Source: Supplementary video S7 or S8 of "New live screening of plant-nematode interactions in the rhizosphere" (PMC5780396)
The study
The authors develop live assays for free-living nematodes (FLN) around plant roots, combining transparent soil (Nafion particles in a refractive-index-matched liquid), a light-sheet biospeckle method for finding nematodes, and confocal laser scanning microscopy for high-resolution imaging. Nematodes are mixed assemblages extracted from local soil.

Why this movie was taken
It is one of the confocal timelapse sequences of FLN behaviour in transparent soil. It shows FLN among tobacco roots in microcosms made from microscope slides; the matching liquid is Ludox TMA (S7) or Percoll (S8). The frames are a single greyscale view that looks like transmitted light, with no coloured marker visible. The nematode species and any treatment are not stated for this movie. Sequences were recorded continuously with a resonant scanner; the frame interval is not given and no clock is printed. Scale bar 250 µm. Many frames in the file are duplicates.

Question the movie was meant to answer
What can be seen of a live nematode's behaviour and position relative to a root in this system?

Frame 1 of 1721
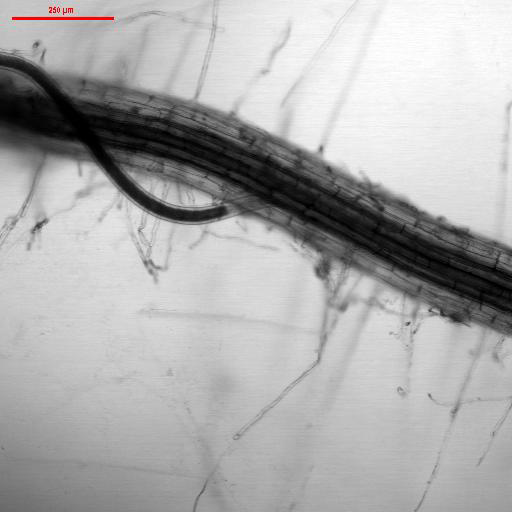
A tobacco root shares its rhizosphere with a large free-living nematode. The root's cells run in long files around a denser core, where the vascular stele lies, and epidermal cells send out root hairs as thin tubes that widen the absorbing surface. Roots release sugars, mucilage and dead cells that feed microbes, and free-living nematodes graze those microbes, hunt other small animals or feed on the root itself; this animal's diet is unknown.

The nematode's body is opaque along most of its length because the intestine, probably packed with lipid granules and food, absorbs and scatters light, while the cuticle and body wall form a clear margin. The gut ends abruptly before a clear, narrowing region that can be followed past the root's edge and faintly over its cell files. That is probably the pharynx and head, though a clear tail is possible until movement or mouthparts show otherwise.

Nematodes crawl by alternately contracting dorsal and ventral muscles against a pressurised body cavity, pushing on their surroundings. This animal holds such a wave, crossing the root and curving back to its flank among the hairs. One frame cannot show whether it is moving, and overlap in transmitted light does not prove contact or entry. The movie will test whether it explores, feeds or simply passes along the root.

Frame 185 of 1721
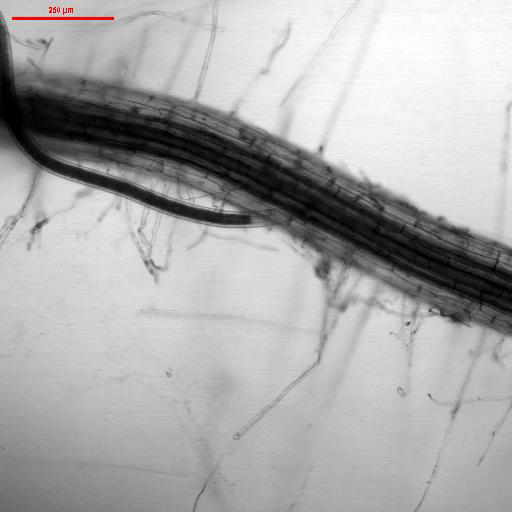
The nematode is alive and undulating: a body bend travels away from its clear end, while that end slips a short way along the root's flank. The abrupt end of the gut advances only about 60 µm, but the place where the body crosses the root shifts roughly 180 µm the other way. The deep curve opens into a shallow one lying almost parallel to the root.

Dorsal and ventral muscles are probably contracting in sequence along the body, since thrust points opposite to the wave. This supports the clear end being the head, though a reversing animal could look similar. So much bend movement for so little advance suggests slippage, as expected where the liquid and sparse hairs offer little to push against.

Thin hair-like structures beside the rear part shift as the body sweeps past, so it probably brushes them. The root's cell files look unchanged, and nothing yet shows feeding or entry.

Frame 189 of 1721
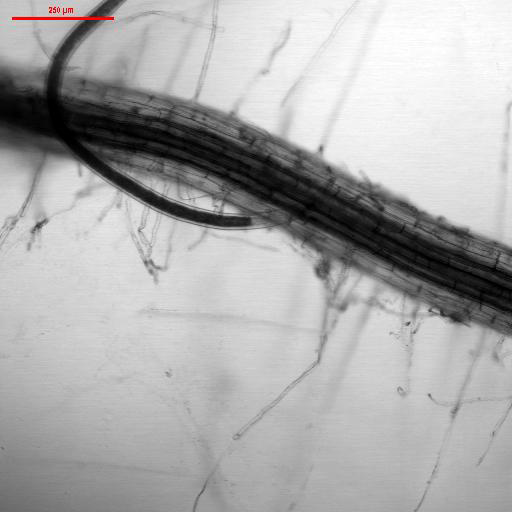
The nematode swings its rear back into a deep curve while its front stays almost still. The clear front can be faintly traced over the root, with its tip beyond the middle of the stele, and neither the tip nor the abrupt end of the gut moves more than a few micrometres. Yet the body's crossing of the root shifts about 100 µm toward the front, most of that in a single step. The S-bend becomes one arc, concave toward the root, so muscles along that side are probably contracting while the opposite side relaxes.

The crossing has reversed, but the wave has not. The main bend keeps its place on the body, roughly 500-600 µm behind the gut boundary, and deepens there, carrying the rear around with it. My reading of a wave travelling away from a head therefore still holds, although no mouthpart confirms which end this is. The still front could be probing or resting, and nothing shows which.

Thin hairs on the root's far side are displaced with the sweeping body, which supports mechanical contact. The root's cell files remain unchanged.

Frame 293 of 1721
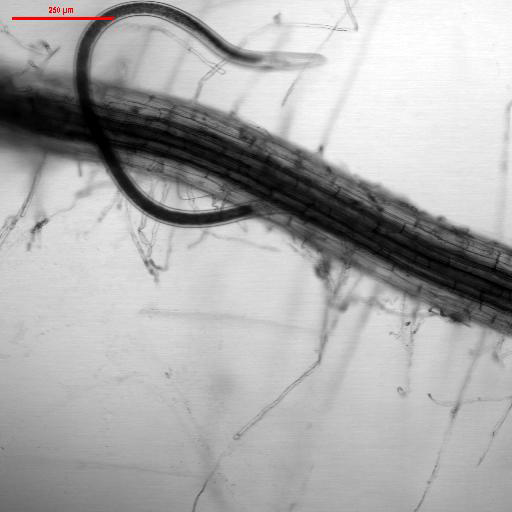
The nematode folds itself into a tighter loop and sweeps its front across the root. The clear front, faintly traceable over the cell files, first reaches beyond the stele; its tip then swings more than 100 µm along and back toward the near margin, while the gut's end shifts only about 30 µm. This end is therefore mobile, not anchored, although which tissue layer it passes above or below is not shown.

Muscles along the inner side of the loop are probably shortening as the opposite side is stretched. The body's crossing slides nearly 100 µm toward the front, and the far half swings in until its other end comes into view and curls rootward. The visible body is now roughly 1.4 mm long.

The newly seen end is also clear, for about 150 µm beyond the gut, so a clear end alone does not mark the head. This end is pointed, then blurred and blunter, probably through a change of focus. A fresh bend forming just behind the root-side gut boundary and moving rearward again favours that side as the front.

Root hairs on the far side bend and kink as the body sweeps by, so the animal is probably pushing them aside. The root itself looks unaffected.

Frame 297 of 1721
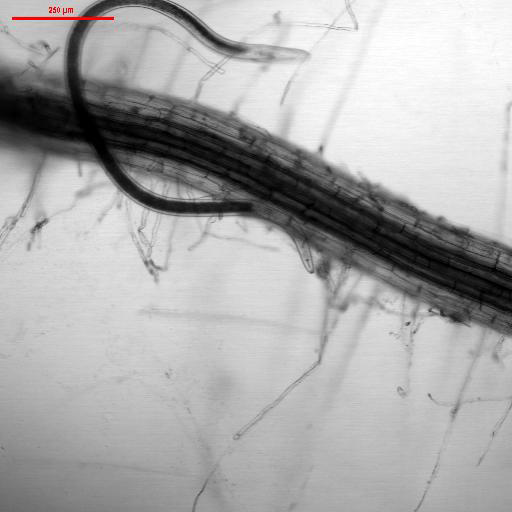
The nematode swings its root-side end off the root and into the liquid, showing again that this end is not held inside root tissue. The tip, last traced over the root near its margin, hooks out about 110 µm beside the root hairs in one quick movement, while the gut's abrupt end barely moves. Local muscle contraction is probably steering it, as the deep curve behind flattens.

The clear region here is about 220 µm long, roughly a seventh of the body, and starts at a sharp gut boundary, as a pharynx would. At the other end the gut narrows more gradually. Inside the tip, a thin dark rod about 30 µm long runs from the mouth end back to a dark dot. This looks like a stylet, the mouth spear, with its thickened base, and makes the root-side end very probably the head. Plant-parasitic nematodes need a stylet to feed (PMC5697168), but some fungal feeders and predators carry one too, so the diet stays open.

The far end draws back about 40 µm and the loop shifts sideways, so the animal repositions its body without clear forward progress. No feeding is visible.

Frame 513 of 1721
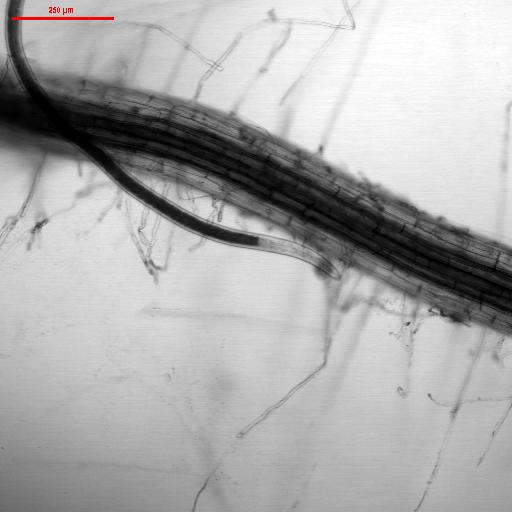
The nematode swings its head out of the root hairs, then sweeps it back to a hair cluster on the root's flank, as if searching or steering. The tip first moves about 170 µm out into the liquid, with a smooth, free outline. A bend concave toward the root then forms at the tip, spreads through the clear region and reaches the body behind the gut boundary, while the tip starts to curl the other way. Dorsal and ventral muscles are probably contracting in sequence from this end backward. In C. elegans too, the curvature wave is modelled as starting in the head segment and passing backward (PMC3391229), so this agrees with the stylet-like rod in marking the head.

The far end meanwhile draws out of view as the loop opens, yet the gut boundary mostly swings sideways, so the body is probably still slipping. The tip meets a root hair, whose kink ends up shifted about 14 µm, suggesting a push. As the tip touches and then slides along this hair, the rod points straight at it. The base of the rod shifts by only a few micrometres relative to the tip while the head turns and refocuses, so a thrust cannot be separated from tilt. The tip now overlaps the hair bases, but no feeding or entry is visible.

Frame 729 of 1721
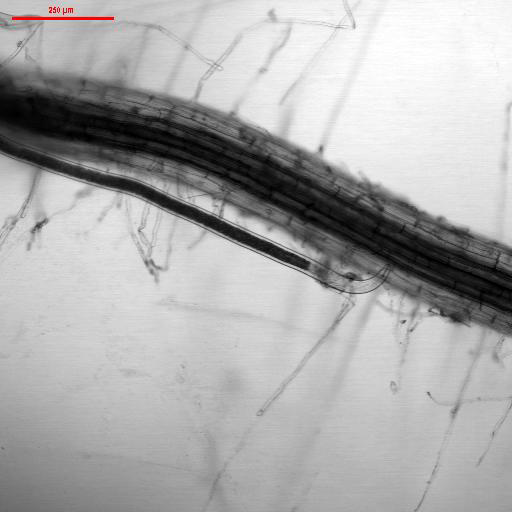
The nematode first gains ground along the root, then holds nearly still and uses its front end to search. Early on, the gut boundary moves about 135 µm along the flank as the whole trunk leaves its crossing over the root and comes to lie alongside it, the clearest advance yet. The body then barely moves for a spell. After that the gut boundary shifts only tens of micrometres while the head, which has bent away from the root and blurred as it probably left the focal plane, swings back through nearly 300 µm to the root's edge. The muscles of the front region are probably reversing their bend largely independently of the trunk, as in foraging movements of other nematodes.

The returning head passes the kinked root hair just as its base-side bend shifts and its outer part moves about 75 µm, now strong evidence for pushing. A dark clump at the hair bases is also nudged as the front passes over or under it. A tapered clear end appears briefly on the root's far side, probably this animal's tail looping back into view. The tip now overlaps the root margin, but no stylet action, feeding or entry is visible.

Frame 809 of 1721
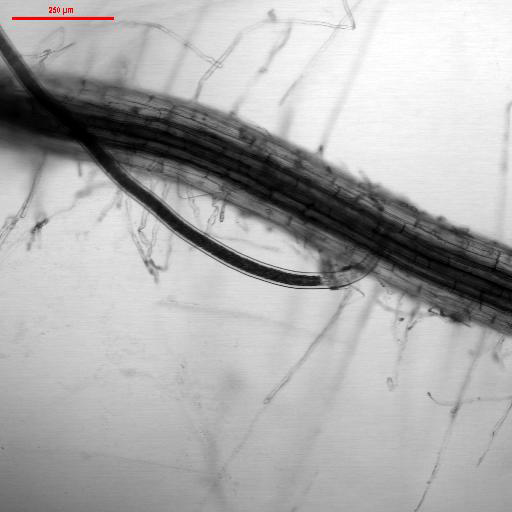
The nematode passes its head bend back into its trunk, the pattern expected of a contraction wave driving forward crawling, and carries its head over the root. The curve concave toward the root was confined to the clear front region; it now includes the front of the gut-filled trunk, which bows away from the flank. Muscles on the root-facing side are probably shortening there in sequence.

The gut boundary moves roughly 45 µm, mostly along the root, while the rear part swings about 250 µm sideways and ends up crossing the root. Much of the movement therefore still goes into sweeping, although this small advance supports the head assignment. The start is slow, with most of the swing coming later.

Hairs on the root's far side shift as the rear arrives, and the kinked hair near the head is displaced again, its free end by about 35 µm, so the body probably pushes both. The head tip can be traced faintly as it moves about 80 µm inward from the root margin, over the stele. Its outline stays smooth and the cell files beneath are unbroken, so it probably lies above or below the root, with nothing to indicate entry.

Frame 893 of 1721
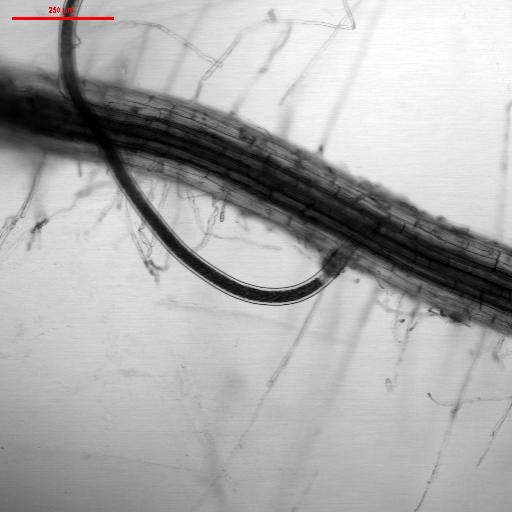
The nematode keeps passing its body wave rearward while its head reaches nearly across the root, but the gut boundary gains no ground. The deepest part of the bend moves roughly 90 µm back along the trunk and bows about 40 µm farther from the root, while the gut boundary stays within about 15 µm of its place and turns toward the root. Behind the root crossing, the body now curves the opposite way, so muscles on opposite sides are probably contracting in the two regions. The rear swings about 150 µm sideways, quickly at first and then slowing. The wave still fits forward crawling, but its thrust is probably lost to slipping or absorbed as the loop deepens.

The front region draws a long hair along, bringing its tip about 40 µm nearer the root, probably by contact. The rear meets a hair tangle, which may form the small bump now on its flank. The head tip, faintly traceable, advances about 55 µm beyond the stele toward the root's far margin, and a hair there shifts as it arrives, which suggests that it touches hairs at that face. This overlap does not show feeding or entry.

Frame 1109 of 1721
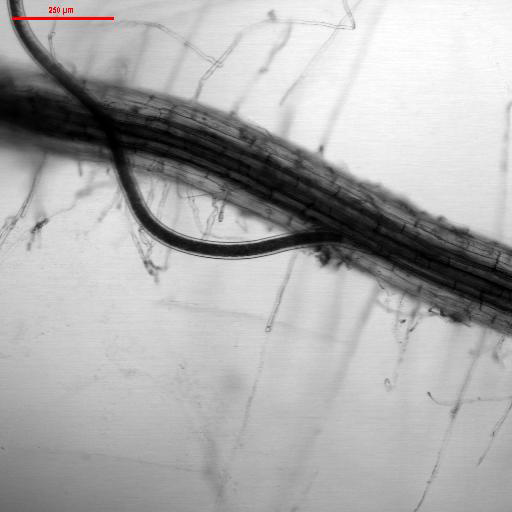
The nematode swings its gut-filled trunk from the root's flank onto the root and turns its head to point along it, without clear forward progress of the body. The gut boundary moves about 120 µm, but almost all of this is toward the root: it swings in, then slides over the margin. The length of body ahead of the root crossing stays nearly the same, so the lack of progress at frame 893 continues.

The bend concave toward the root passes steadily rearward, by about 100 µm beside the root and farther along the body itself, and then flattens. A gentle opposite curve forms in front of it. The head, faintly traceable over the cell files, swings from the root's far side to lie along the stele, its tip moving roughly 150 µm. Opposing muscles are probably contracting in sequence from the front, while the root crossing stays nearly fixed and the rear swings outward by over 100 µm.

A long hair's swollen outer point is drawn about 130 µm rootward, probably pushed or snagged by the body. The clump at the root margin was uncovered by the departing front; the dark mass at the hair bases was already there. The smooth, traceable front gives no sign of entry, though its depth is unresolved.

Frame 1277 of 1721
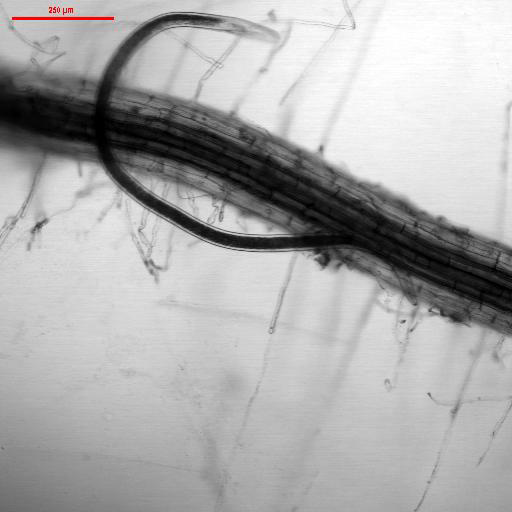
The nematode carries its body bend through to the rear while a new bend forms in the trunk nearer the head, as repeated muscle waves would produce. The curve concave toward the root migrates more than 200 µm rearward to the root crossing. The trunk first flattens toward the flank, then bows out again nearer the head. The rear starts slowly, then swings quickly across the hair zone and curls around, bringing a clear, tapered end into view. Its gradual gut ending fits the tail.

The head, faintly traceable over the root, at first reaches a little farther along the stele, then sweeps back across the cell files to the near margin, its tip travelling about 150 µm. The crossing stays nearly fixed and the gut boundary, seen through the overlap, gains only about 30 µm, so this is mostly reshaping and head searching. The dark lines now emerging at the near margin are the front of the animal itself, with its outline intact; entry is not shown.

A kinked hair is left reshaped where the rear swept past. The swollen hair stays put as the trunk moves about 50 µm away, so it is not held fast to the body.

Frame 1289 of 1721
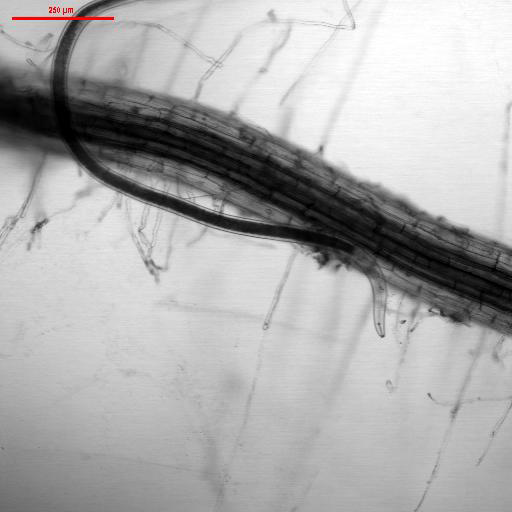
The nematode swings its head off the root and into the liquid, while the trunk straightens along the flank. Muscles along the inside of the trunk's bend are probably relaxing as a new local contraction turns the head. The shift starts slowly; later the head hooks outward, its tip moving about 60 µm in one quick step. The trunk's root crossing moves nearly 100 µm away from the head, but the gut boundary shifts only about 20 µm, mostly outward, so the loop is opening and the head redirecting, without clear withdrawal or advance.

The sharp gut boundary stands clear of the root's dark core, with about 225 µm of clear front beyond it, matching my earlier measurement. The smooth, intact front emerges without visible root damage, which makes entry while it lay over the root unlikely. Sharp focus again shows the dark rod in the tip ending in a rounded base about 30 µm back, as a stylet would. It keeps this length as the head turns, so no thrust is seen. Hairs beside both the trunk and the rear loop shift, consistent with pushing.

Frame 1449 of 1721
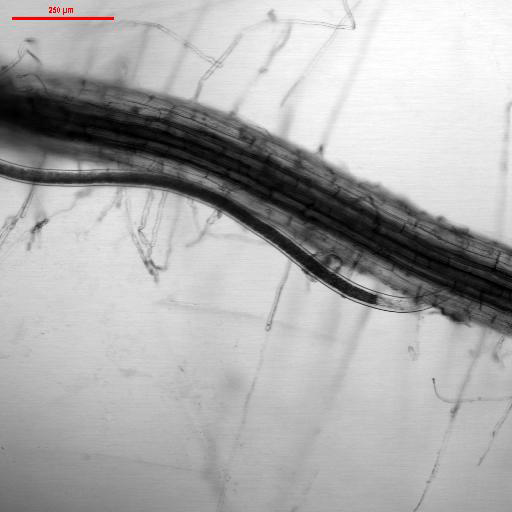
The nematode unrolls its loop, gains ground along the root and turns its head back to it, passing a muscle wave rearward as forward crawling requires. The head first reaches farther into the liquid, then curls rootward and travels about 260 µm to the margin, probably because the root-facing muscles shorten. The bend bulging toward the root moves nearly 300 µm back along the trunk. The gut boundary at first swings outward as it advances, then moves more directly along the root, ending more than 100 µm farther on. As in the earlier clear advance, the gain comes while the trunk lies alongside the root.

The root crossing slides rearward out of view while the gut boundary moves on, as expected if the loop opens and the body slides forward.

The sweeping head shifts nearby hairs, and the trunk presses over the debris clump, now partly hidden beside a ring-like fragment. Before the head curls back, the stylet-like rod stays about 30 µm long in the free tip, with no lasting protrusion. The tip again overlaps the root, with no visible feeding or entry.

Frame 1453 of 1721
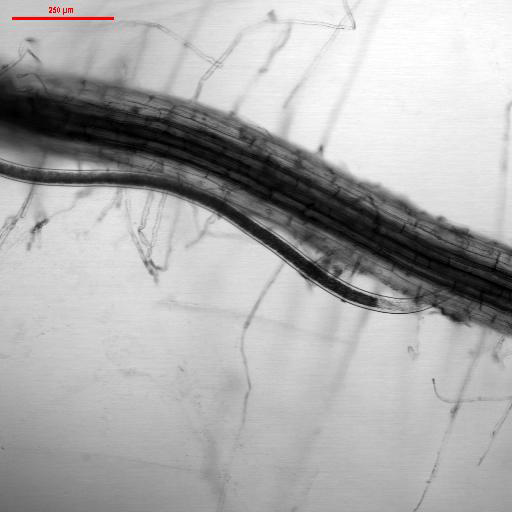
The nematode presses its trunk slightly away from the root, probably through a little extra muscle shortening on one side, while its position along the root hardly changes. The trunk between the root contact and the gut boundary moves outward by about 10 µm and the gap beside the root widens, but the gut boundary gains almost nothing along the flank, and the head stays over the root margin.

The strongest response comes from a root hair under the trunk. It swings about 50 µm toward the nematode's rear and goes from nearly straight to kinked. This far exceeds the body's own shift, so the hair probably slipped or sprang free after being bent, as an elastic tube would, or was levered near its base. Its outer part is now sharper, so it probably also changed depth. A thinner thread continues past the rounded swelling I described earlier and bends about 50 µm beyond it. The swelling is therefore a separate feature from the kink, perhaps a true local widening or an attached body. The ring-like fragment between trunk and root also tilts, probably pushed or dragged by the body.

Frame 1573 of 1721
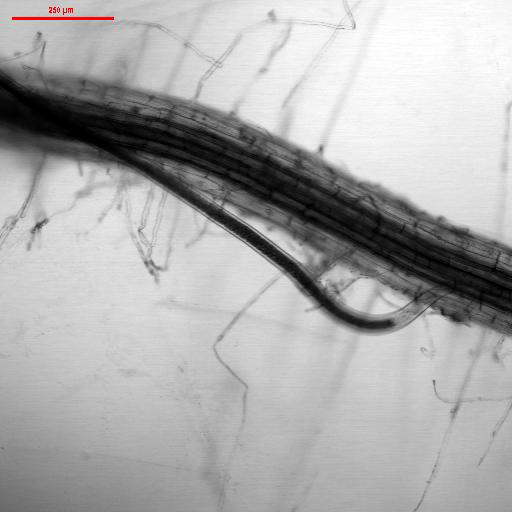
The nematode edges forward along the root, but much of the thrust goes into deepening the bend behind its head. The gut boundary advances about 60 µm along the flank and bows about 30 µm away from it, while the clear front curves more steeply onto the root. The head tip, faintly traceable over the root's margin, hardly moves. Root-facing muscles are probably shortening there, with the trunk pushing forward behind a nearly stationary front. Whether the tip is gripping, probing or simply held by friction cannot be seen, and nothing shows feeding or entry.

The rear swings steadily across the root by over 200 µm and finally disturbs hairs on the far side. It darkens and blurs there, so it probably crosses outside the focal plane rather than through tissue.

The kink in the long hair beneath the trunk moves about 60 µm farther rearward early on, then drifts only slightly while staying sharp. My earlier idea that it sprang free now looks less likely than continued bending or trapping by the body. A short hair-like projection emerges from under the trunk, probably pushed out by it.

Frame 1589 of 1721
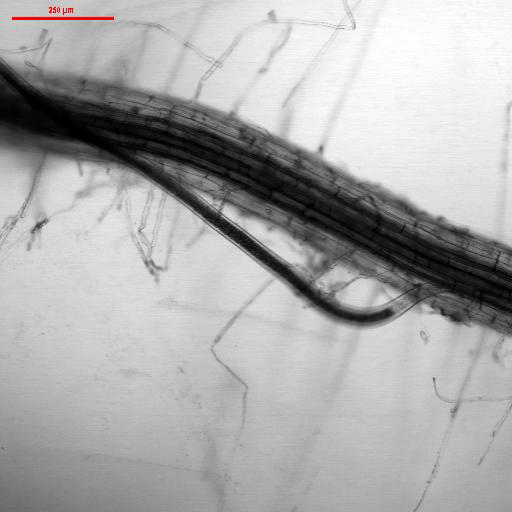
The nematode lets the bend behind its head become shallower and begins passing it rearward, without gaining ground. The gut boundary swings nearly 30 µm toward the root but does not advance along the flank, while the outermost part of the bend moves about 25 µm back. The trunk behind straightens, shifting about 15-20 µm away from the root. Root-facing muscles are probably relaxing near the gut boundary as contraction passes backward. The clear front now turns along the root after meeting its margin, rather than running straight across it, so the opposite bend of the next wave is probably starting. Its tip can be traced only faintly over the root, and feeding or entry cannot be judged.

The rear keeps sweeping onto the root's far side, nudging hairs there. A small curled hair near the head is drawn about 35 µm rootward, probably by contact. The long hair's kink barely moves as the trunk shifts, so it is not simply carried along with the body.

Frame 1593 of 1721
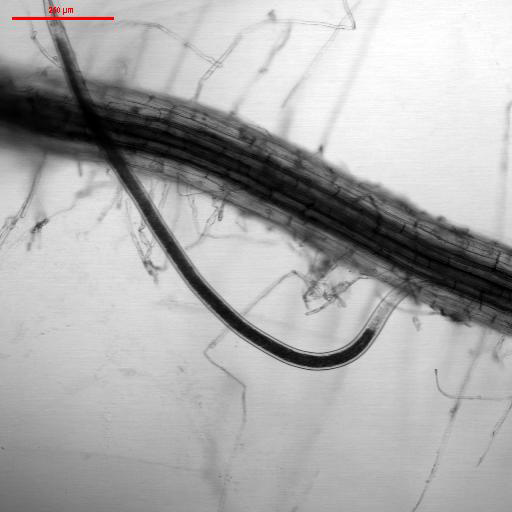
The nematode throws its trunk into one deep arc away from the root, bowing well over 100 µm farther into the liquid while its front stays on the root. The gut boundary swings about 70 µm outward and slips slightly back along the flank, and the head tip, faintly traceable over the root, is drawn back by about 70 µm, so this bending brings no advance. Muscles on the root-facing side are probably shortening along much of the trunk. The deepest point of the bend also lies farther behind the gut boundary, fitting a rearward wave. Nearly all of this occurs in one recorded step, followed by only a small drift, so a rapid swing and a gap in recording cannot be separated.

The rear swings across the root, displacing hairs and bringing its clear, tapered end into view. The trunk sharpens while the root's focus holds, so it probably changed depth.

The debris clump stays at the root, and the kinked hair shifts only about 20 µm. The front rises steeply to the margin and then bends along the root, so the opposite bend that seemed to be starting is still there.

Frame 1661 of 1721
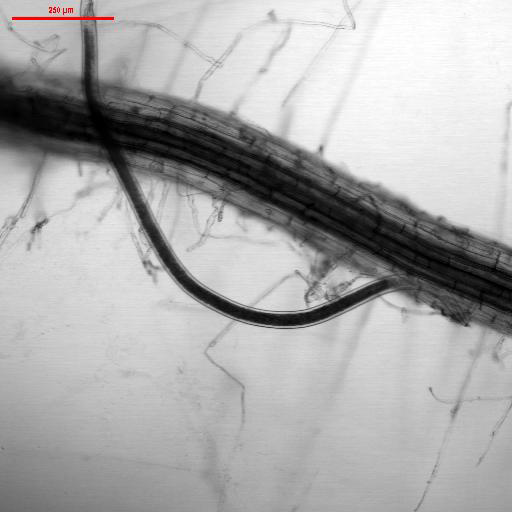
The nematode carries its deep bend rearward and develops the opposite bend at its front. This is the expected wave for forward crawling, but it brings no clear advance. The arc's deepest part shifts about 80 µm toward the tail and 100 µm back toward the root, while the rear swings about 75 µm and curves more strongly near the crossing. Root-facing muscles are probably relaxing near the gut boundary and shortening farther back.

The gut boundary swings about 120 µm to the root margin, slowly at first, faster midway, then slowing. Yet the body length between it and the nearly fixed crossing hardly changes, so this is mostly reshaping. The clear front now arches over the margin and turns outward, and its tip, faintly traceable, sweeps more than 100 µm from over the cell files to the root's outer edge. The opposite bend is thus plain.

The trunk overlaps the debris clump, a hair near the head shifts about 40 µm, and a hair beside the departing tail is left kinked. The front keeps a smooth outline over unbroken cell files, so feeding or entry is not shown.

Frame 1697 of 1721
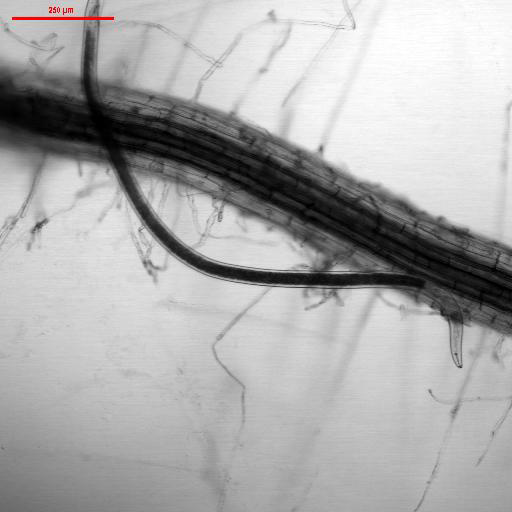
The nematode completes the opposite bend it had begun at its front, turning its head out of the root margin into the liquid while the earlier bend passes rearward. The tip emerges beyond the debris clump and ends up extending roughly 115 µm past the margin, fast at first and then slowing. About 220 µm separates it from the gut boundary, matching the clear front seen before. Its intact outline and the unbroken root surface suggest that the front passed above or below the root rather than through it.

The gut boundary advances about 75-85 µm, after a slow start, as the trunk flattens toward the root by over 100 µm. Muscles on the root-facing side are probably relaxing there and shortening farther back. The body length between the gut boundary and the root crossing hardly changes, so most of this gain comes from straightening the loop.

The trunk sweeps over the debris clump, and the long hair's kink shifts about 25 µm, probably through contact. The stylet-like rod is sharp again, its rounded base about 30 µm behind the tip. That spacing holds steady as the head moves through open liquid, so no thrust or feeding is seen.

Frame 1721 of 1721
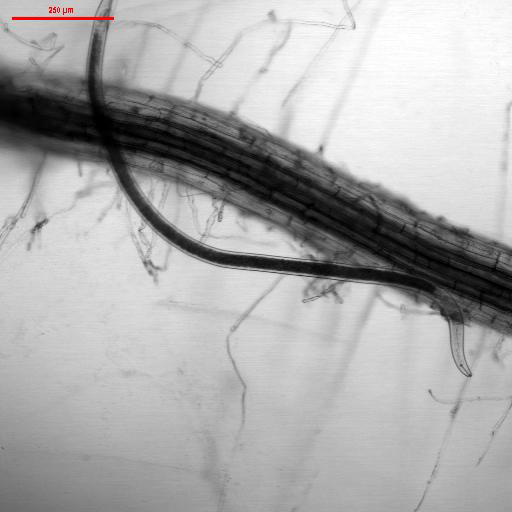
The nematode passes its opposite bend from the clear front into the gut-filled trunk, and edges forward as its rear loop straightens. The gut boundary advances about 30 µm along the root and now curves away from it, while the head tip reaches about 30 µm farther. The tip also hooks forward along the root, perhaps the start of the next root-facing contraction. The trunk moves about 35 µm toward the root, concentrating the older bend nearer the crossing, and the tapered tail appears to draw in slightly. The body ahead of the crossing lengthens by only about 10 µm, so a little of the advance is probably real sliding and most comes from straightening.

The long hair's kink moves steadily almost 40 µm with the trunk and opens, while its outer bend stays put. The hair is probably dragged, partly recoiling, or both.

By the end, the movie shows repeated head-to-tail waves, head searching on and off the root, and intermittent, inefficient progress beside a visibly intact root. Pushed hairs support contact. The head probably carries a stylet, but feeding, entry and the animal's species remain unresolved.

